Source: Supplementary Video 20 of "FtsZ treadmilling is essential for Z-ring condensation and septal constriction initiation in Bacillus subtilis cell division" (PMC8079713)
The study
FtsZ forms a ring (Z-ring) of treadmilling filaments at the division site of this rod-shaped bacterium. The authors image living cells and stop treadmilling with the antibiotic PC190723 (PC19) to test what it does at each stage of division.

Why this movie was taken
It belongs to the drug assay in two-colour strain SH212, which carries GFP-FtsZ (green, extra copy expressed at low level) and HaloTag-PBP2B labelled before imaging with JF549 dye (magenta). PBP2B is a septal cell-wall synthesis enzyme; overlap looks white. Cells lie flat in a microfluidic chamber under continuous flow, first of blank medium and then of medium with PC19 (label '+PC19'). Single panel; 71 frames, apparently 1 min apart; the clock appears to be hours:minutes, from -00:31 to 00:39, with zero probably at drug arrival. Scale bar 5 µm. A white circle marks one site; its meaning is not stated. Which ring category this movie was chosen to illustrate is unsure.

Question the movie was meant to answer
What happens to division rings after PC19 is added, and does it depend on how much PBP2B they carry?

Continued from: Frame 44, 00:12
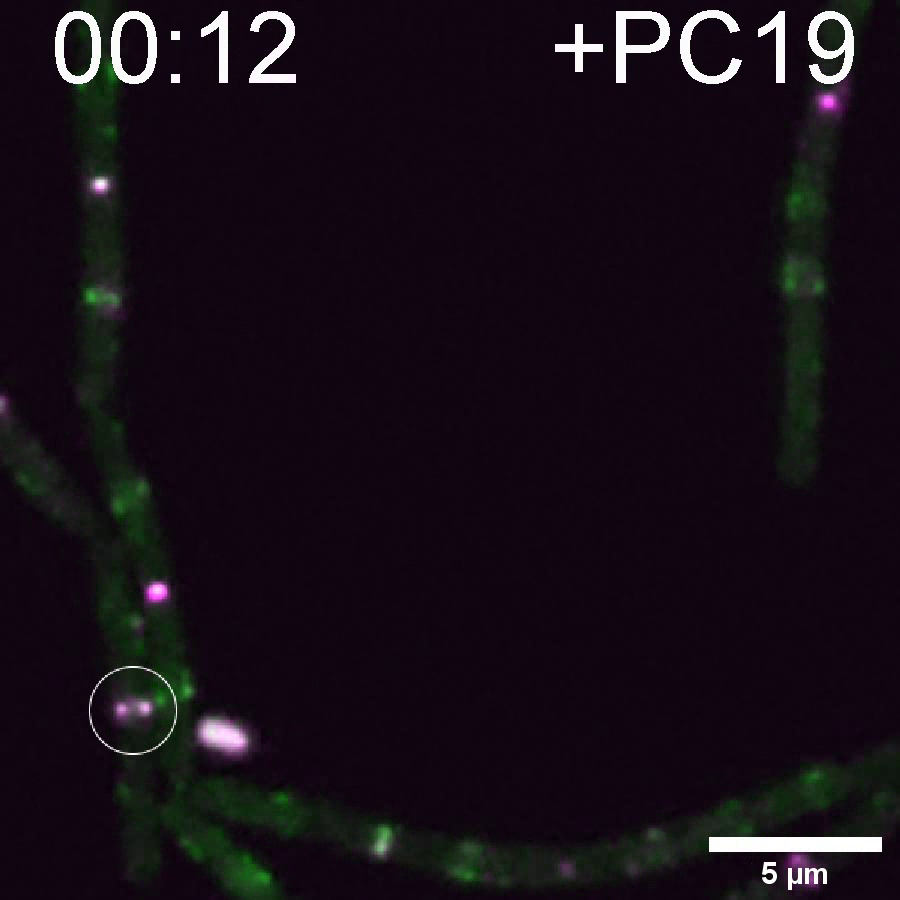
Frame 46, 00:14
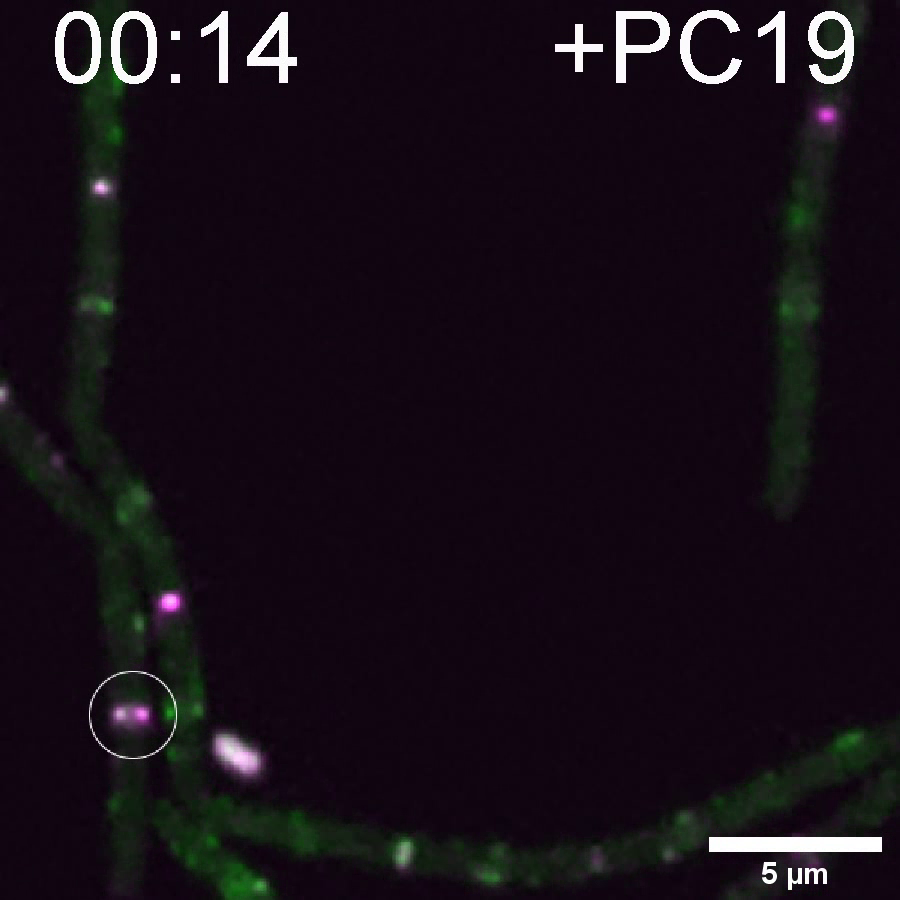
Late septa go through their final steps under PC19 in the same order as before the drug. The end ring's compact spot shrinks slightly and loses GFP-FtsZ relative to PBP2B, so FtsZ is probably starting to leave here too. The septum farther along keeps its bright, FtsZ-poor PBP2B spot. Near the scale bar, another chain's PBP2B spot spreads and fades within two minutes, like the releases before treatment, so PC19 probably does not block disassembly of the finished machinery.

The circled ring keeps PBP2B at both edges, but its spacing barely changes; the constriction suggested earlier remains unconfirmed. The bent arm's bar also changes little.

The young ring beside the end ring realigns into a sharp GFP-FtsZ band as its displaced PBP2B patch fades, so its loss of order was partly temporary. It now spans about four-fifths of the cell's width, having been full-width when the drug arrived, so it may be constricting very slowly. The separate cell's FtsZ ring becomes more diffuse, while the distance from its PBP2B spot to the free pole grows about 5%: elongation continues even as this early ring fails to mature.

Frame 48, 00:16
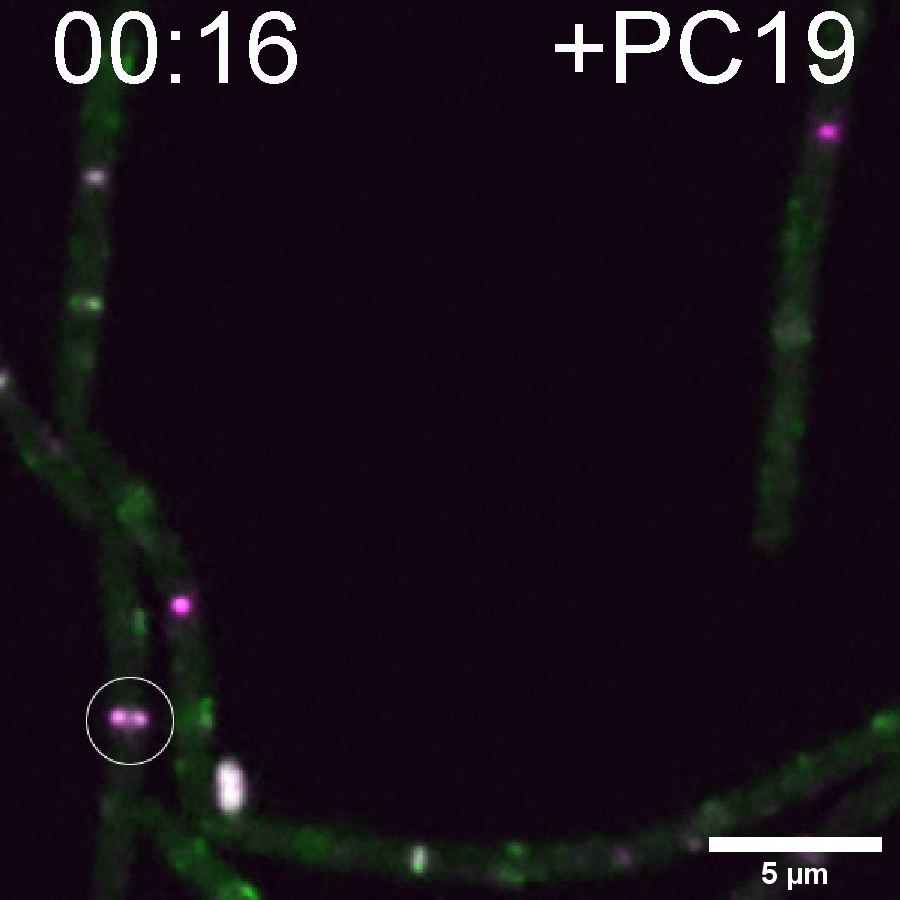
The PBP2B-rich end septum appears to be entering its release step, while younger sites under PC19 progress slowly or not at all. Its compact spot dims and spreads slightly across the cell between 00:15 and 00:16. GFP-FtsZ and PBP2B fade in similar proportion, so my suggestion that FtsZ was leaving first here is not supported. The septum farther along still holds bright, FtsZ-poor PBP2B.

The circled ring brightens slightly in PBP2B at both edges, but their spacing changes by no more than a few percent. It is loaded with synthesis enzyme, yet constriction remains unproven. The bent arm's ring is a slightly tighter bar.

Beside the end septum, the young ring stays a sharp band of about four-fifths of the cell's width, with PBP2B again visible at one edge. In the chain beside the circled ring, FtsZ at two opposite edges collapses into one-sided foci, probably stabilised filaments that cannot redistribute into a ring. The separate cell's FtsZ band fades to a faint patch while that cell elongates about another 4%, so growth continues without ring maturation.

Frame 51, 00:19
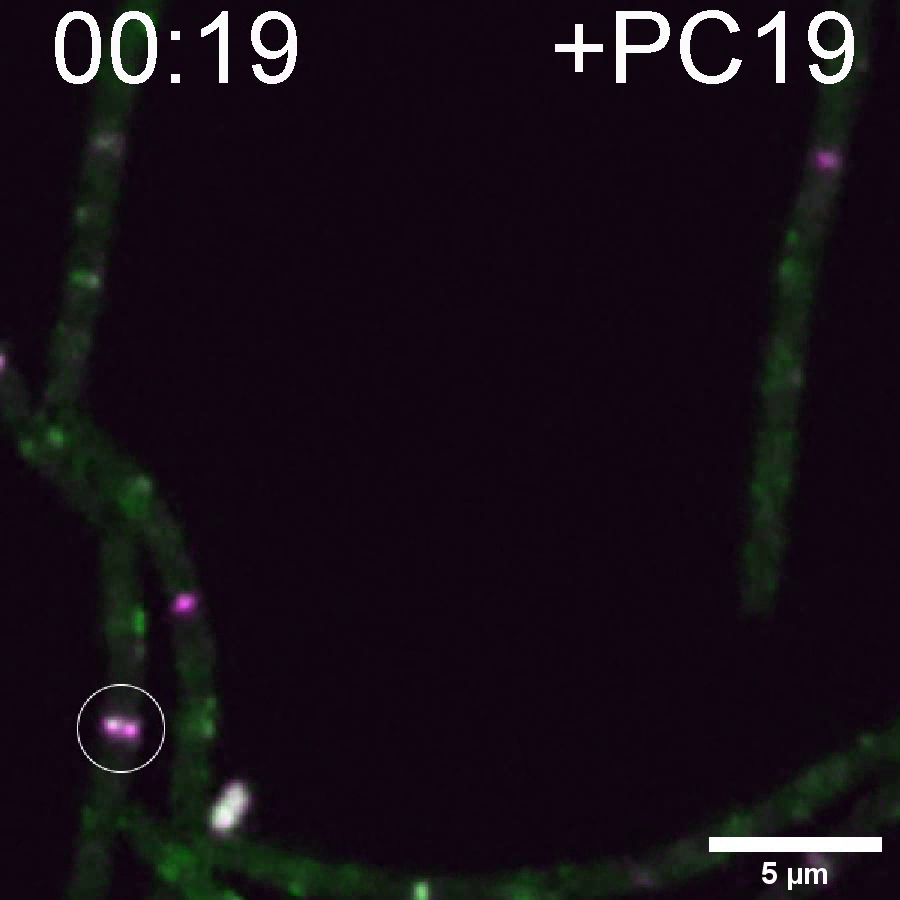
The circled ring now looks as though it really is constricting, even though treadmilling has probably been stopped for many minutes. Its PBP2B-rich edges draw together by roughly another tenth, gradually, and lie about a quarter closer than when the drug arrived, well inside the cell's width. It was still wide then but has gained PBP2B, so the loaded synthesis enzyme can probably drive inward growth without moving filaments. FtsZ remains at both edges, unevenly shared.

The end septum completes its release, its compact PBP2B spot spreading by 00:17 into a faint full-width band by 00:19. The FtsZ-poor septum farther along shrinks and dims at 00:19, perhaps about to follow.

The separate cell's PBP2B-poor FtsZ band dissolves into scattered foci, although the stretch from its PBP2B spot to the free pole grows about 8%. The young ring beside the end septum has little PBP2B but is now clearly narrower than the cell around it, so it is constricting slowly. One-sided FtsZ foci remain in place near the circled ring. Two PBP2B-poor rings thus have opposite fates: the one already condensed when the drug came survives, the loose one does not.

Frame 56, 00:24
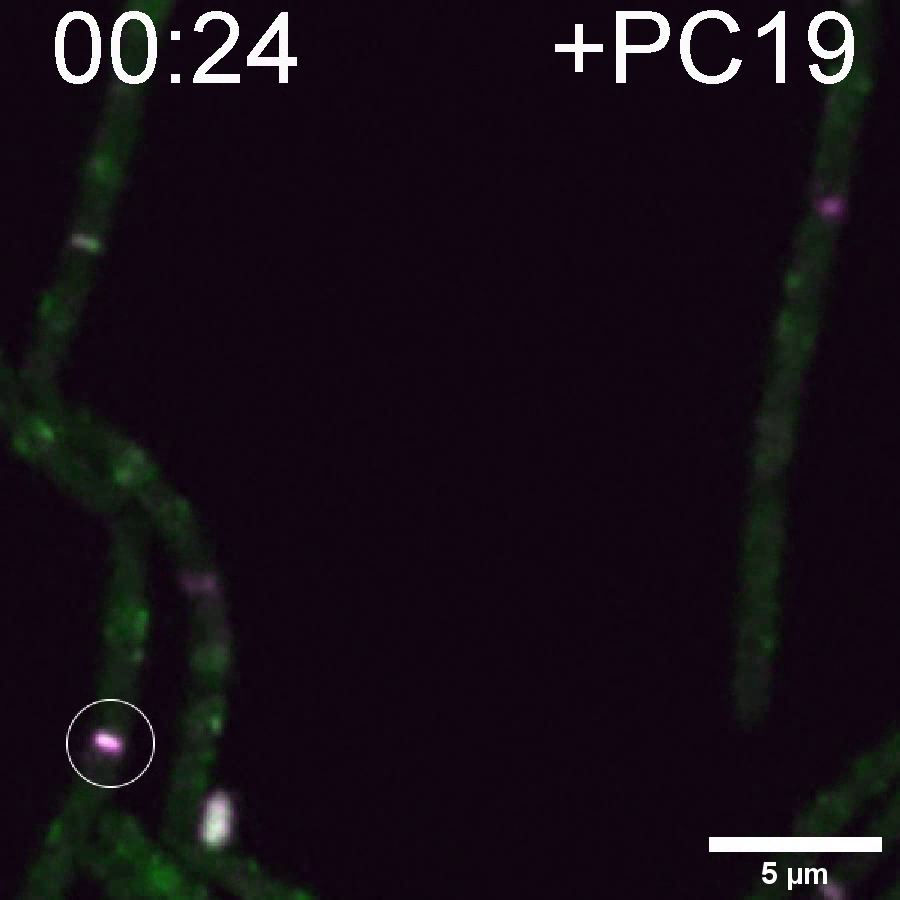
The circled ring keeps constricting under PC19, which strengthens the case that septal synthesis can continue without treadmilling once PBP2B is loaded. Its two edges draw together gradually and merge into one short bar by 00:24, about five minutes from separate edges to bar. FtsZ still overlaps PBP2B, so the filaments are probably carried inward with the growing wall.

The FtsZ-poor septum finally releases PBP2B: the spot dims steadily from about 00:19 and spreads into a faint two-edged, full-width band at 00:24. It took about 16 minutes from compact spot to release, against seven or eight in the untreated septa followed here; but the treated end septum took only about nine, so the drug does not slow this step uniformly.

The young ring beside the finished end septum has closed to about three-quarters of the cell's width and gains PBP2B relative to FtsZ by 00:23–00:24, so it is maturing late rather than failing. The separate cell elongates about 14% past its PBP2B spot with only scattered FtsZ, and FtsZ beside the circled ring stays mostly one-sided.

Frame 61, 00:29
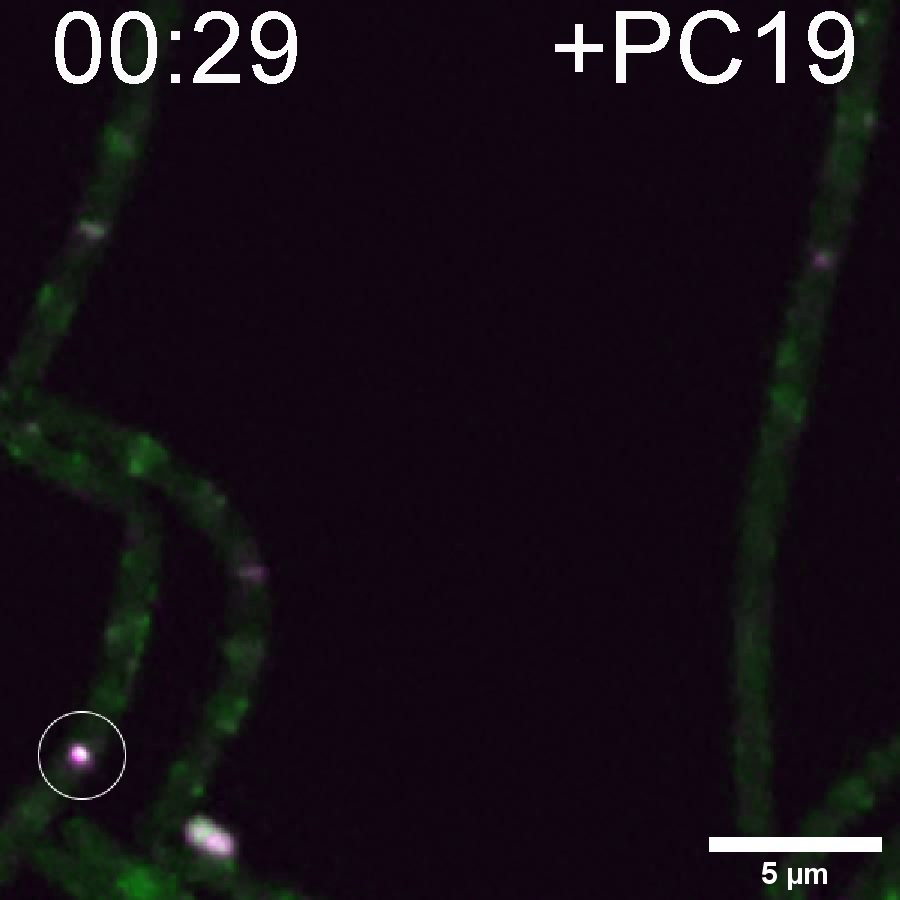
The circled ring is nearing the end of constriction under PC19. Its bar closes to a compact spot, losing about a third of its length, most of it by 00:27, after which it is near the resolution limit. FtsZ still overlaps PBP2B in the spot, so this septum has not yet cleared its filaments or released its enzyme. A ring that was wide at drug arrival has thus closed almost completely, probably by PBP2B-driven synthesis that no longer needs treadmilling.

The separate cell's compact, FtsZ-poor PBP2B spot dims after 00:26 without clearly spreading, probably starting its release. The septum that released PBP2B earlier keeps a faint, flickering band, so dispersal is incomplete.

The young ring on the other arm still holds both proteins, with no clear further PBP2B gain, and draws in only slightly more, to about two-thirds of the cell's width. Its constriction is real but roughly half as fast as the circled ring's. FtsZ elsewhere stays in patches and one-sided foci, although the separate cell lengthens at least 10% past its PBP2B spot: growth continues without new rings forming.

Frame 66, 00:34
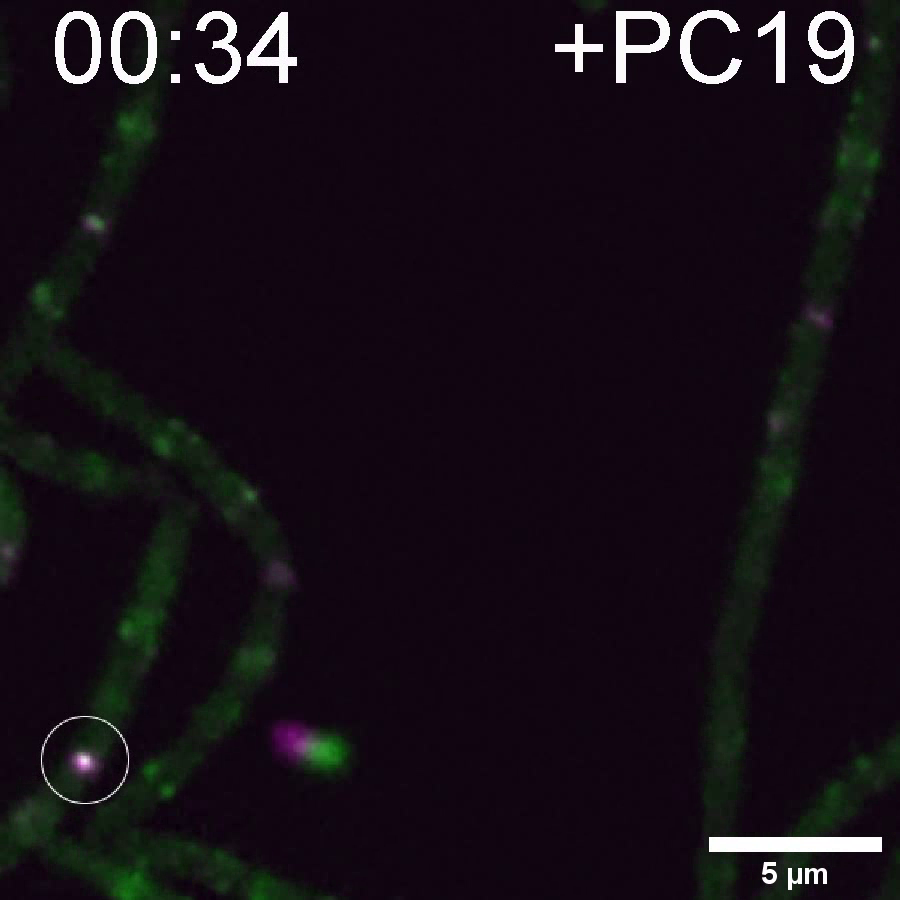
The circled septum pauses at its final stage: it stays a compact spot holding both FtsZ and PBP2B, perhaps slightly dimmer, with no spread of enzyme to the cell edges. Since about 00:27 it has kept filaments that untreated septa usually cleared before PBP2B left. Stabilised FtsZ may be slow to leave, but other septa cleared or released it under PC19, so this is not a general block.

The young ring on the other arm draws in from a bar to a shorter, spot-like form, about half the cell's width, still carrying both proteins. This continues the slow constriction it has shown through most of the drug period, despite its modest PBP2B signal. That signal may understate the enzyme present: dye was added only before imaging, so newly made PBP2B should be unlabelled.

The separate cell's PBP2B spot spreads into a faint band by 00:34, supporting the release suggested earlier. Beyond it, a weak patch with traces of both proteins persists without forming a ring. The circled septum and its neighbouring bend move about 6% apart, so growth continues while FtsZ elsewhere stays in foci.

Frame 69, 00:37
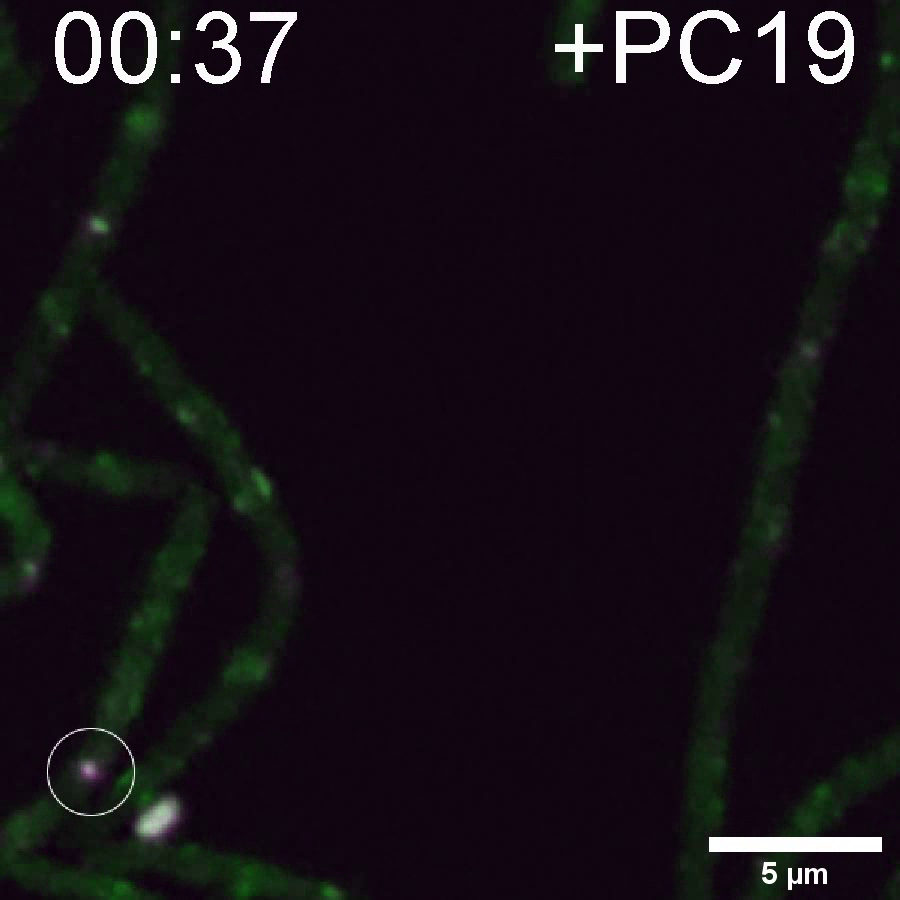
The circled septum is starting to dismantle its division machinery. Its compact spot dims steadily from 00:35 to 00:37, losing both PBP2B and overlapping GFP-FtsZ, yet without spreading to the cell edges, so release is under way at most. Some FtsZ remains to the end, which fits slow clearance of stabilised filaments, though one septum cannot establish that.

Older septa are further along: the faint PBP2B band on the curved chain beside it fades almost to background, and the separate cell's band dims too, probably as enzyme disperses into the new poles. The other arm's late ring stays a small spot with both proteins, its FtsZ share fluctuating, so completion is not yet visible.

Elsewhere PC19-treated FtsZ still rearranges: on the curved chain it gathers into a bright one-sided streak with a weaker opposite focus, while the focus in the cell beside the circled septum dissolves. Foci are therefore not permanently frozen, but none becomes a PBP2B-rich ring, even as that cell lengthens about 8%.

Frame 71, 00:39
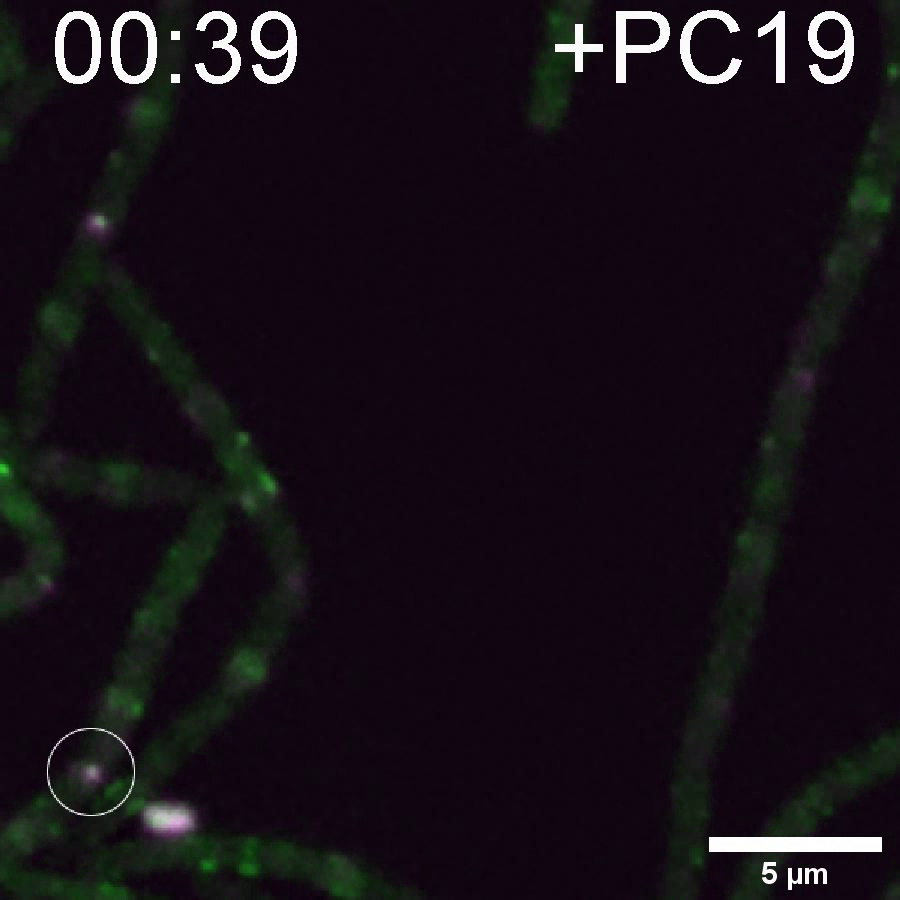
The circled septum goes on dismantling its machinery as the movie ends. Its PBP2B spot dims again by 00:39, and a faint trace of enzyme now lies to one side, possibly the first sign of the spread seen at other finished septa. Some GFP-FtsZ still overlaps the spot, so full clearance is not shown. The other arm's late ring remains a compact spot with both proteins, so it has not visibly finished.

FtsZ still forms clusters under PC19. In the cell next to the circled septum, a patch with brighter foci gathers close to that septum by 00:39, perhaps using subunits freed there, though the cytoplasmic pool could supply it equally well. The curved chain's streak sharpens, then sits beside a second focus. None of these gains clear PBP2B.

Overall, rings loaded with PBP2B closed without needing treadmilling, if PC19 stopped it as expected, at about the untreated pace. The circled ring shows that still-wide rings can finish too. Among PBP2B-poor rings, the loose one in the separate cell dissolved, while the already condensed one on the other arm closed slowly, and no new FtsZ cluster became a ring.

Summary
In these *B. subtilis* chains, FtsZ filaments gather into a band, condense into a Z-ring and recruit PBP2B, whose wall synthesis closes the septum. Before drug, all stages coexisted. Loose FtsZ bands sharpened and gained PBP2B at both edges (-00:28 to -00:18). A mature ring narrowed from bar to spot (-00:18 to -00:14). It lost visible FtsZ by about -00:11, then released PBP2B, which spread and faded by -00:05.

The PC19 label appears by 00:01. Two PBP2B-carrying rings in the upper chain, already constricting by 00:00, closed to spots by 00:09. The circled ring carried PBP2B while still wide at 00:00, narrowed gradually from about 00:09, became a bar by 00:24 and a spot by 00:27–00:29, then dimmed from 00:35. Meanwhile FtsZ gathered into scattered or one-sided foci, and the separate cell's PBP2B-poor band broadened from 00:02 and dissolved by about 00:19. Elongation fell from about 3.2% to 1.6% per minute for roughly nine minutes, then largely recovered (2.6–2.8% in the separate cell); drug and medium change cannot be told apart.

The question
The movie answers this partly. Rings with clear PBP2B went on to close: the two upper-chain rings at 24–25 nm in diameter per minute, and the circled ring at about 28 nm per minute once under way (00:16–00:28). Untreated rings closed at 17–41, so no slowing is evident, though few rings are compared. Of two followed PBP2B-poor rings, the separate cell's failed, and the companion Supplementary Video 19 circles exactly that site in the same field. The young ring beside the end septum instead narrowed slowly (6–15 nm per minute) from full width at 00:05 to a spot by 00:34. At drug arrival its FtsZ was condensed (about 0.4–0.5 µm along the cell) while the separate cell's was loose (about 0.8 µm), so condensation as well as PBP2B load may decide fate. This fits work with another drug, in which early rings broke up and rings with substantial PBP2B finished (PMC7921118). PBP2B load is uncertain late on: the label was given once and fades as cells grow. There is no parallel untreated control, and one-minute frames cannot show that treadmilling stopped.

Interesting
FtsZ often left closing septa before PBP2B, and PBP2B then spread across the cell (-00:14 to -00:05). The last wall synthesis may need little FtsZ. I am fairly sure of the order, less so of its meaning, since unlabelled FtsZ could remain. Test: label all FtsZ and track single PBP2B molecules in late septa.

Final disassembly may be slower under PC19. From compact spot to PBP2B release took seven or eight minutes in three untreated septa, but about nine and sixteen in two treated ones, and the circled septum had not clearly released after about thirteen. Stabilised filaments might delay it. I am unsure, given three treated septa and one near normal. Test: time this step in many treated and mock-switched septa.

FtsZ foci under PC19 kept rearranging: one dissolved by 00:37 while a streak formed on the curved chain. Filaments may still fragment, diffuse or incorporate new subunits. The rearrangement is fairly clear, although focus shifts could contribute; its cause is a guess. Test: image faster with TIRF, and photobleach foci to measure exchange.

